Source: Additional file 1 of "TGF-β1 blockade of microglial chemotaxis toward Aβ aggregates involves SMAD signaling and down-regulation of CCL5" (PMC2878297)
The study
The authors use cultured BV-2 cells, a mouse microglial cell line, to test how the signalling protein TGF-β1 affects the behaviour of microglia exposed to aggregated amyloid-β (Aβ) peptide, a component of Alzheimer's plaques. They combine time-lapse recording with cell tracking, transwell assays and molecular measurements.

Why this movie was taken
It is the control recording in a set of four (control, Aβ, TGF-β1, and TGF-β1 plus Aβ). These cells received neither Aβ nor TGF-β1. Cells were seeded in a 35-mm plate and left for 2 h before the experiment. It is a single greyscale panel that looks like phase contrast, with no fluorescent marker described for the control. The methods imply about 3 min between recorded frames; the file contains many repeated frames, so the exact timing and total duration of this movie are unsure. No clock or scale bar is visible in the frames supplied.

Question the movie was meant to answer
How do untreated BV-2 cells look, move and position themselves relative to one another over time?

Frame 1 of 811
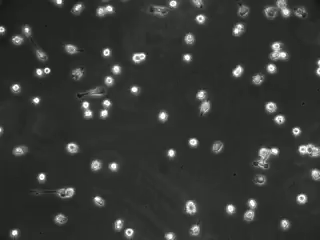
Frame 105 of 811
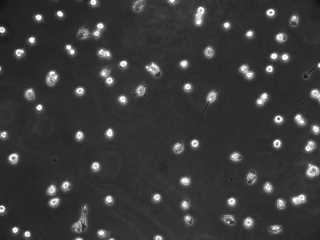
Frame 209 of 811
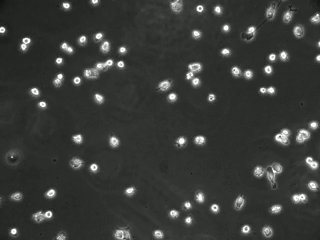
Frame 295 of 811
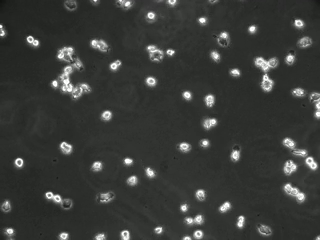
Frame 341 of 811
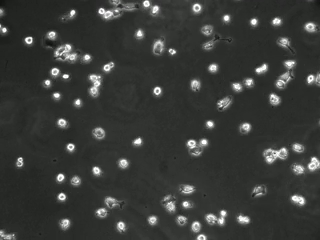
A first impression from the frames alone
Untreated cells become increasingly associated although single contacts keep breaking. Seen and measured in the notes: the share of cell-covered area in touching groups rose from about a quarter near frame 105 to over half by 425 and about three fifths at the end. Random placement at matched density gave only about 0.2 early and 0.25-0.3 late. Large clumps split repeatedly (341, 425, 653), so this is not simple irreversible sticking. Inference: adhesion, unseparated daughters or a secreted short-range cue shifts the balance of contact gain and loss. A control that self-associates matters when Aβ or TGF-β1 effects on positioning are judged against it.

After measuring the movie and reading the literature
Untreated microglia gather into loose, reshuffling groups
In the one untreated recording, mouse microglial cells are increasingly found in touching groups, beyond what cell number or chance placement explains, although the groups keep splitting and re-forming; the cause cannot be told from this movie.

What is not tested comes first: there is one untreated recording, no lineage tracing and no intervention, so the cause of the grouping is open. One measure also failed to support the trend: nearest-neighbour excess does not rise significantly.

Untreated BV-2 cells crawl, meet and form small, loose groups. The first reader said that the share of cells in groups rises although contacts keep breaking. That holds. The share of cell area in touching groups climbs from 0.38 to 0.67 (0.29 at frame 105). It exceeds the 95th percentile of a matched random placement in 236 of 270 frames: only 4 of 30 in the first ninth, 30 of 30 in each of the last five.

Artefacts do not account for it. Repeated, blank and dim frames were removed, isolated-cell area is stable, and several masks agree. Cell number supplies about a third of the rise. A null that keeps regional density gives 0.29 to 0.42, and a model of dividing walkers without cohesion gives 0.33 to 0.40.

The groups are fluid. Merges and splits both about double and stay nearly balanced, and clumps visibly assemble and break. Splits per grouped cell are flat over time, at about half the rate of non-cohesive model cells. This fits weak, reversible cohesion. Yet no single stalling value fits both share and split rate, contact barely slows tracked cells, and tracked contacts are kept for less time late in the movie (short, biased tracks). A secreted attractant is not excluded: untreated cells release CCL2 and CCL5, but pairs show no attraction at 13-26 pixels.

The other movies are not replicates. Neighbour fraction rises in the two with Abeta and not with TGF-b1 alone, where segmentation is unreliable.

The paper counts only stacks of more than ten cells and calls control tracks random. Its figures nevertheless show touching control cells and a few clusters without Abeta. Aggregation of primary microglia and coalescence of the N9 line are already described. New here is only the density-corrected time course and the merge and split rates in one recording. Its use is practical: a control that groups by itself should be the baseline for a clustering score.

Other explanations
1. Cell number alone: null rises 0.31 to 0.41; contributes about a third of the rise, insufficient.
2. Regional crowding (cells gather at the top, lower left empties; quadrat variance/mean 0.72 to 1.62): 25 px jitter null 0.29 to 0.42 against 0.39 to 0.64. Contributes; about 20% as main cause, because finer substrate unevenness was not tested.
3. Unseparated daughters: division model 0.33 to 0.40. Real lineages not traced; about 5%.
4. Secreted attractant: about 12%. For: untreated cells release about 110 pg/ml CCL2 and 48 pg/ml CCL5 (read off Fig 5E), and pairs at 26-40 px separate less than expected in the first two thirds (0.15 against 0.39; 0.24 against 0.48). Against: no attraction at 13-26 px, and none at 26-40 px in the last third (0.60 against 0.55). Tracks lost on merging bias against seeing approach.
5. Halo or focus merging: stable isolated-cell area and matched stamps argue against; under 5%.

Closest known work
PMC2878297 (opened): same movie; a few control clusters and slowing on cell-cell interaction; no contact share over time. PMC3853476 (opened at matching passages): nearest independent result; primary microglia tend to aggregate in the culture chamber and N9 microglial cells tend to coalesce, with no Abeta mentioned in those passages. Same kind of self-association; different cells, no rate or time course in the passages read. Left as new: the density-corrected time course and merge/split rates for BV-2 in one recording. PMC8963880 (opened, keyword search, no match). PMC4851333 (abstract only): theory of chemotactic aggregation with cell-cell haptotaxis. The other searches showed no BV-2 contact kinetics.

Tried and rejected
Null from positions pooled over each window gave 0.45-0.58, close to or above the real value in some windows; set aside because stationary cells are drawn repeatedly, placing copies side by side. Ring-template detection missed many late cells in S3 and nearly all in S2 and S4, then crashed. Loose mask on S3 picks up background (about 450 'cells'). Early detectors gave false centres in S3. My first report said that grouping grows by faster turnover rather than stickier contacts; a check narrows this, since splits per grouped cell are flat and below the non-cohesive model.

